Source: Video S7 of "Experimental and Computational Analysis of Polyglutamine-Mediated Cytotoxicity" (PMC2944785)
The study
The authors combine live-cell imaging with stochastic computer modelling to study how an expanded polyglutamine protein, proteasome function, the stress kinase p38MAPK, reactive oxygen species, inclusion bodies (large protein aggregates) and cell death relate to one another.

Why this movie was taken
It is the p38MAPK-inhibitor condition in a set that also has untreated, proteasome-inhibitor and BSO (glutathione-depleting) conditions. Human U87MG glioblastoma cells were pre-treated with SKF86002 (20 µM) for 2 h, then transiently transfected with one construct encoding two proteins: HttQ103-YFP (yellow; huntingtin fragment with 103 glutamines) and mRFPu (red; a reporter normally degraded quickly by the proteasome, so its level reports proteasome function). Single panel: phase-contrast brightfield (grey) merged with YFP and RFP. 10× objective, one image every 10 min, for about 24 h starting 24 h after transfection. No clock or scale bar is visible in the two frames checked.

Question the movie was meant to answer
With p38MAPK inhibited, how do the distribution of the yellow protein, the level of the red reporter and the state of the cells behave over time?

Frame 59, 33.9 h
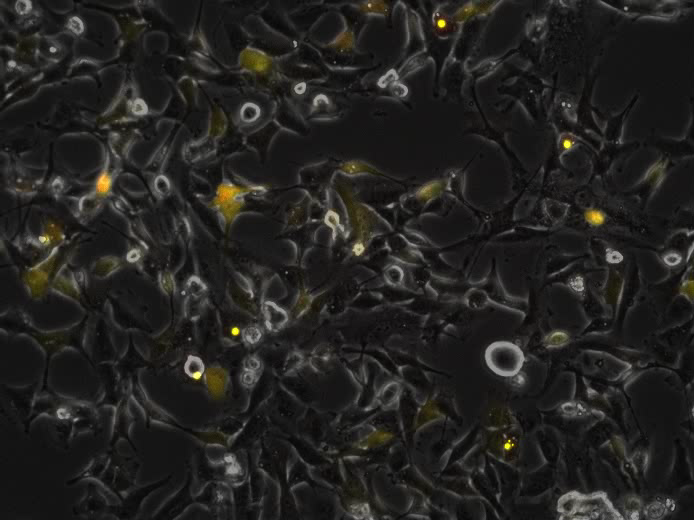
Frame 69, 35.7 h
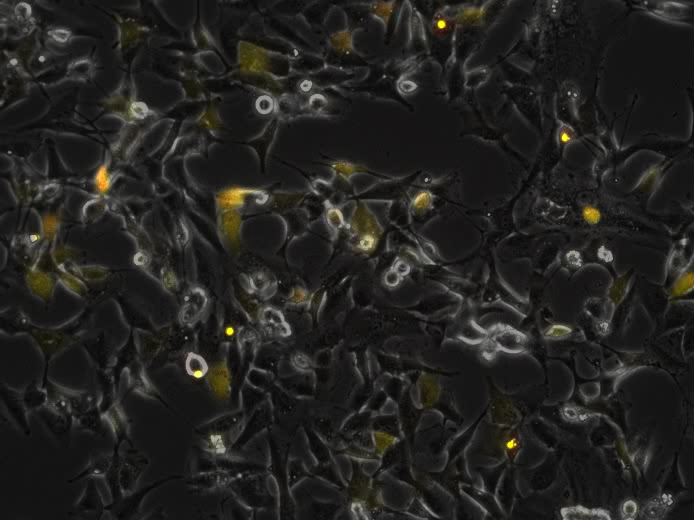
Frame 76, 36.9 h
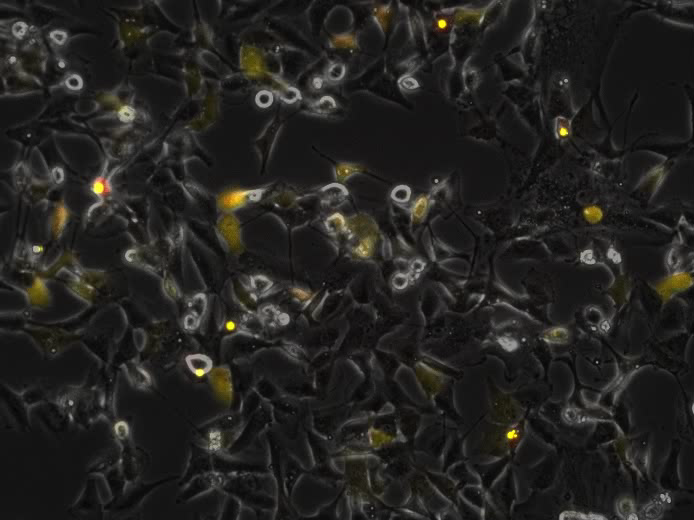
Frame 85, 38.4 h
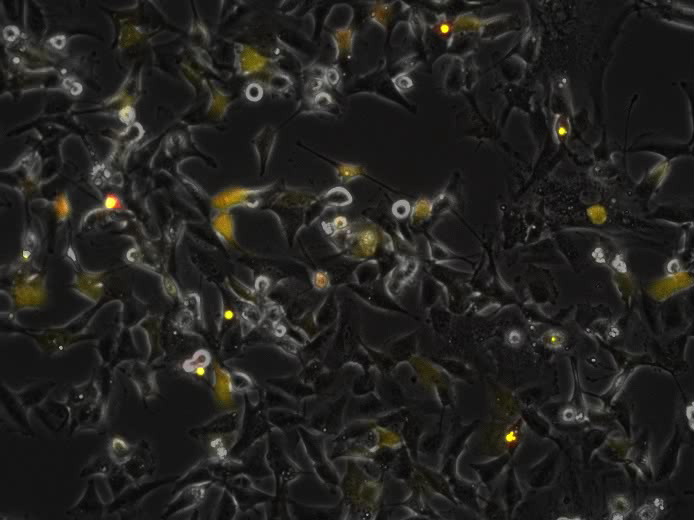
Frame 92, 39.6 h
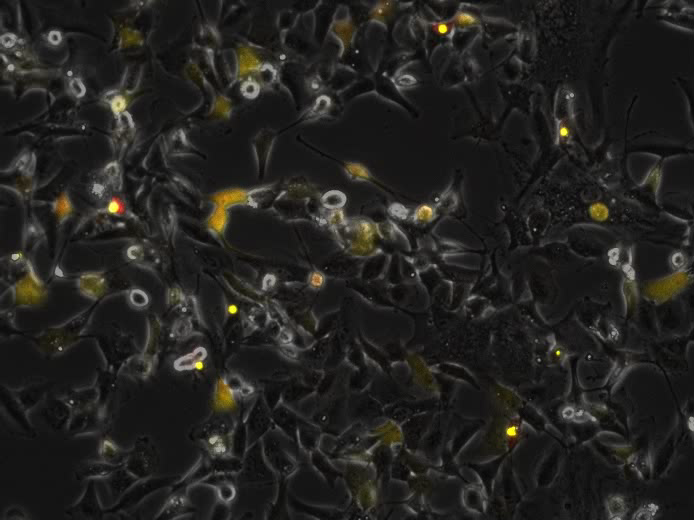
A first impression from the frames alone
MRFPu climbs for many hours after soluble polyglutamine has been drained. Seen: around 33-34 h this cell has an inclusion cluster and almost no mRFPu. A haze is visible by about 36 h, and strong mRFPu surrounds the inclusion at 43-48 h. Soluble HttQ103-YFP was largely gone before the rise, so unmasking cannot explain it. Inference: clearance worsens after aggregation here, the reverse of the order in the left host, where mRFPu came first. Both directions of the polyglutamine-proteasome loop may therefore occur in one field. Rising expression or contraction of the cell could contribute.

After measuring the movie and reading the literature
Proteasome reporter keeps climbing after clump formation
In 1 of 6 trackable clump-bearing cells treated with a p38 stress-kinase inhibitor, a red protein meant to be destroyed quickly kept building up for about 15 hours after the yellow huntingtin protein had gathered into a clump, but the clump kept growing too, so whether disposal got worse or production simply went on is untested.

Said first: the tests that would decide the cause, a stable red protein and an independent proteasome probe, are not in these movies. What follows establishes one cell's time course and how often it recurs, not a mechanism.

A huntingtin fragment with 103 glutamines first spreads through the cell and then collapses into an inclusion. The same message encodes mRFPu, which a healthy proteasome removes quickly. The first reader saw one p38-inhibited cell in which mRFPu rose long after the collapse and inferred that clearance failed after aggregation.

The rise is real. Video S8 shows the same field without phase contrast. Puncta appear at about 31 h, and soluble yellow falls about fivefold by 32 h and stays low. Red beside the inclusion climbs from 5 to 29 grey levels by 48 h. Outside the fringe it rises about tenfold, and red pixels become more numerous, so contraction is not the cause. Another inclusion grew large without a red halo, excluding bleed-through. A small red rise already precedes the puncta, at a red-to-yellow ratio ordinary for the field, so the order is not cleanly reversed.

The pattern is a minority one: 1 of 6 trackable SKF hosts, 2 of 13 isolated untreated hosts, 2 of 8 isolated BSO hosts, against 6 of 9 with proteasome inhibitor. A check shows a clear untreated example.

The cause is open. The inclusion grew from 21 to 71 pixels alongside the red, and across S8 hosts red gain follows inclusion growth (rho 0.83, n = 8), as it does in untreated (0.48, n = 33) and BSO cells (0.48, n = 20). I favour continued synthesis, with polyQ captured and mRFPu poorly cleared. Against it: the correlation is not significant in isolated untreated or BSO hosts or with proteasome inhibitor; one inclusion grew without red; and the left host gained red with an almost unchanged inclusion. Worsening clearance stays possible, but its best sign, late acceleration of total red while inclusion growth slows, is absent from the fringe-free ring at 41-46 h.

The paper describes a plateau and momentary recovery after inclusion formation in untreated cells, but plots continued increases for proteasome inhibitor and BSO; its SKF example never forms an inclusion. Its scheme already has inclusions relieving the proteasome temporarily while sustaining ROS. A review gives recovery after aggregation as reported in cells and mice; the original single-neuron study could not be opened. This is a confirmed, modest new case with an expression confound that these movies cannot remove.

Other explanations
1. Clearance worsens after aggregation (first reader), about 30%. For: ordinary red/yellow ratio before aggregation; the total's slope rises late (654-955/h at 34-43 h, 1,678-1,828/h at 43-48 h) while the inclusion-volume slope falls (30-64 to 13.5/h); hosts A and L uncouple mRFPu from growth. Against: the fringe-free ring is nearly flat at 41-46 h, so the late acceleration depends on the measure; a small rise already precedes the puncta; 5 of 6 SKF hosts do not meet the criterion; no stable-RFP control.
2. Contraction of the cell, 5%. Against: summed signal and red pixel number both rise. Compression could still hide some early dim red.
3. mRFP maturation or IRES lag, 7%. Maturation takes far less than 15 h (established knowledge); stress-altered IRES output cannot be tested.
4. Bleed-through, chroma fringe or unmasking, under 3%. Host A has a growing bright inclusion without red halo, and soluble yellow was flat while red rose.
5. Signal from the adjacent inclusion-free yellow cell: not supported; it does not carry the red.

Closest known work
Nearest, opened: PMC2944785 (source; passages and figures). Same construct and cells; plots a post-inclusion mRFPu rise under proteasome inhibitor and BSO, plateau untreated. Left as new: one SKF inclusion host that rises, and the host-to-host spread, including some untreated hosts that rise.
PMC4179678 (review, passages opened): aggregate formation correlates with proteasome recovery (Mitra 2009, Ortega 2010), opposite to host B; cites Hipp 2012 for indirect overload.
PMC2662425 (passages opened): GFPu in R6/2 neurons does not correlate with inclusions; reporter mRNA was measured, the control missing here.
PMC2640959 (Mitra 2009) and PMC3307690 (Hipp 2012): tried, not in the open collection, so their single-cell traces are unchecked and may contain such cells. Bennett 2005: title only, from the review's list.

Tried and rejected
Total R-G in an 18 px disc without fringe correction: supporting only, because an inclusion alone gives ~2,000-2,700. Contraction, bleed-through and unmasking rejected. A distinctive pre-inclusion rise in B rejected: a small rise exists, but its red/yellow ratio equals the field's. Inclusion growth as a full account of mRFPu rejected because of hosts A and L. Late acceleration in B not relied on, since the ring does not show it. Left host: disc mRFPu was ~15,000-18,000 in the 2 h before its inclusion, 14,837 about an hour after, 20,819-23,885 later; its ring drop at onset was not read as recovery, because the excluded radius grows when the inclusion appears.

